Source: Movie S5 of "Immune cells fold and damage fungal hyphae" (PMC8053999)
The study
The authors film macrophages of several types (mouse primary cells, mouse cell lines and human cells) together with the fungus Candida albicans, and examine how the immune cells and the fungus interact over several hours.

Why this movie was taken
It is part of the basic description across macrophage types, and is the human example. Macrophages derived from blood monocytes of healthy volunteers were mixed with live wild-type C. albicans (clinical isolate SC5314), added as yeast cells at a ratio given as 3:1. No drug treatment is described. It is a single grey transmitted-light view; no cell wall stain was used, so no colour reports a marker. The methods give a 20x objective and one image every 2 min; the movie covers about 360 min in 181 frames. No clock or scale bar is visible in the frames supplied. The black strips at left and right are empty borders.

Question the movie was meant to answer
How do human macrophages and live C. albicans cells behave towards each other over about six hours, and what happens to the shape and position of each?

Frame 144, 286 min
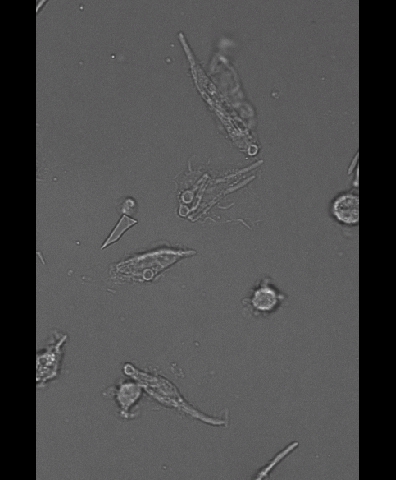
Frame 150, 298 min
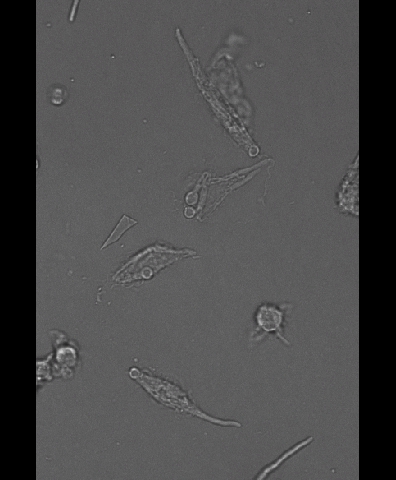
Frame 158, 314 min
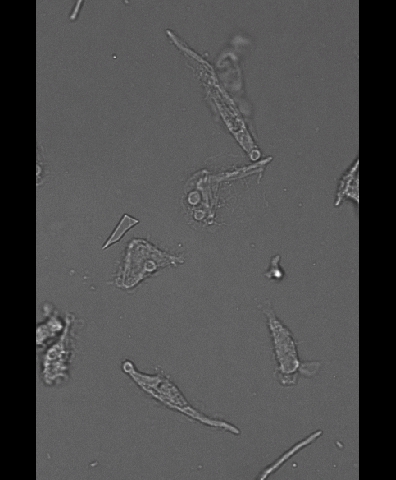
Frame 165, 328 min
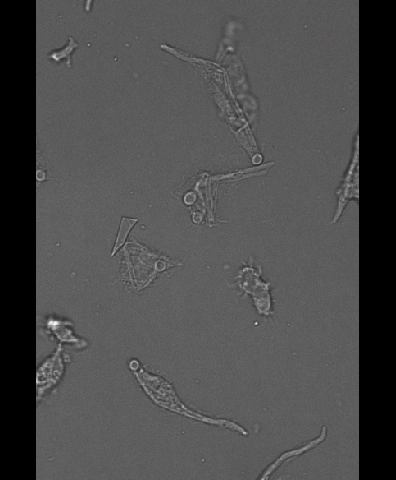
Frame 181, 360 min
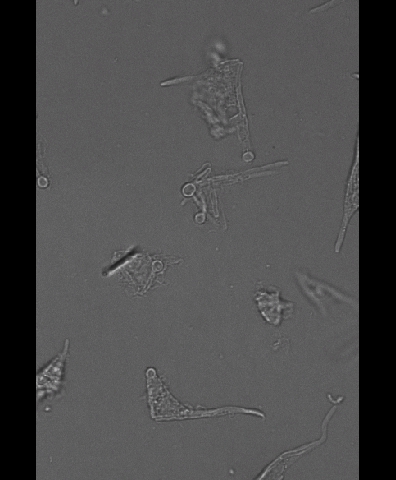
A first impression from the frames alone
Mother and bud, nearly touching at 286 min, are steadily drawn apart until the hairpin has also opened. Seen: the two bodies almost touch at 276-288 min, then their spacing grows gradually through 308, 328, 338 and 348 min. By 360 min it is roughly double, with a visible gap. The notes describe only their earlier approach. The drift begins before the hairpin separates (about 336 min), so it is not simply a result of that break. Inference: host traction may be stressing or rupturing the mother-bud junction, a weak point distinct from hyphal septa. Alternatives are rotation of the pair or delayed natural cell separation.

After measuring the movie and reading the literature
Swallowed yeast pair parts while macrophage folds filaments
In one clearly followed case, two Candida cells swallowed as a mother–bud pair by a human macrophage opened a gap at about 4.4 h, closed again, and ended more than twice as far apart as they began, while their filaments were being folded; what moved them was not tested.

The tests that would decide cause (a neck marker, a z-stack, fungus alone, inhibited macrophages) cannot be run on these recordings. What follows is one clearly followed pair and two weaker cases.

Before uptake the two bodies are a large-and-small budding pair, 13.0 ± 0.4 px centre to centre. The pair is engulfed at about 48 min, and later each body carries its own hypha. The movie legend counts two yeast cells.

The reported parting is real. Spacing holds at 14.2 px from 274 to 298 min, then rises in steps to 28.6 px. It begins before the hairpin opens, as the reader said, although its fastest stretch, 324-340 min, spans that opening.

The description misses an earlier episode. The bodies touch at 248 min, show a clear gap at 260 min, reach about 20 px at 266 min and are back together by 276 min. So 'nearly touching at 286 min' was a re-closure, and the late drift is not the moment a junction failed. Tilt cannot explain 1.5 and 2.2 times the intact length.

What moves them is less certain. The mother stays 28-31 px from the first fold of its hypha, and from 266 min the bud stays near the second. From 274 min on, fold angle and spacing vary together (rho 0.83, 12 hand-read frames). In the six earlier frames they go opposite ways, the frames were chosen afterwards, and the two quantities share a point. This describes late motion only. The simplest account is two separate or weakly attached cells carried by filaments under refolding. Host force is inferred from the paper's folding experiments; push from hyphal growth was not measured.

A probable second pair in this movie goes from about 12 px to 18-22 px in another macrophage, with identity through uptake inferred. In that same group, a cell that arrived separately also sits in contact and fluctuates in spacing, so touching does not prove a bond. In S1, one of five other movies, two attached germinated bodies come apart as a second macrophage hauls on one hypha, partly out of sight. The other four were only sampled and are uninformative.

The paper reports folding, septal fragility and severing at a yeast-hypha junction, but the passages and Fig. 1 that I read do not mention mother-bud parting. Yeast normally activate separation straight after cytokinesis, so the link may already have gone. This is a modest new case of a known effect; mechanical rupture of a surviving junction is possible and unshown.

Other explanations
(a) Fungal growth push or elastic recoil rather than host traction: about 20%. Not excluded; opening, closing and reopening fits it less simply than host remodelling.
(b) Fresh junction rupture at 286-360 min, as the finding suggests: about 5%. Against: a clear gap already at 260-266 min.
(c) Tilt of an intact pair, or tracking or focus artefact: together under 5%. An intact pair cannot project longer than its length; 28.6 px against 13.0-13.5 px.
(d) Within the best explanation, natural separation before any pull (45%) against mechanical rupture of a surviving link (25%). For natural separation: independent germination; yeast cells activate separation straight after cytokinesis (PMC4398349). For rupture: timing with the refolding at 252-266 min, and the S1 case. Contact in a tight phagosome does not prove a bond: in the top-right trio a cell that arrived separately also lies in contact with the middle one, and their spacing goes 10 to 15 and back to 12 px.

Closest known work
Nearest: PMC8053999 (source, opened in passages). Same: macrophages fold filaments, break them at septa, and sever a yeast body at the yeast-hypha junction (S9). What is left as new: the parting, re-closing and parting again of a mother-bud pair, in 1 clear case.
PMC10581180 (opened, passages): Cx43 and actin promote hyphal folding; nothing on bud separation in the passages returned.
PMC4398349 (opened, passages): yeast cells activate septum degradation after cytokinesis, hyphae suppress it; no macrophages.
PMC11482207, PMC3430864 (not opened; abstracts only): hyphal swelling in phagosomes; expulsion and partial engulfment.
Five searches gave no report of phagocytes parting mother-bud pairs; title and abstract searching cannot rule one out.

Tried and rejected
Tilt: rejected by pre-uptake length. Steady single drift: rejected, the pair opens, closes and reopens. Hairpin break as sole cause: rejected, parting begins earlier, though most of the gain overlaps it. A single-hinge account of all the motion: rejected, angle and spacing run in opposite directions in the first 6 hand-read frames. First automatic bud track before about frame 100 locked onto a hypha and was replaced by hand-guided search. Fold segment 2 reads 48 px for most of the series but 52-58 px at frames 162-170, so the lower fold is uncertain there and the last angles are unreliable. No pixel calibration, so no micrometres.

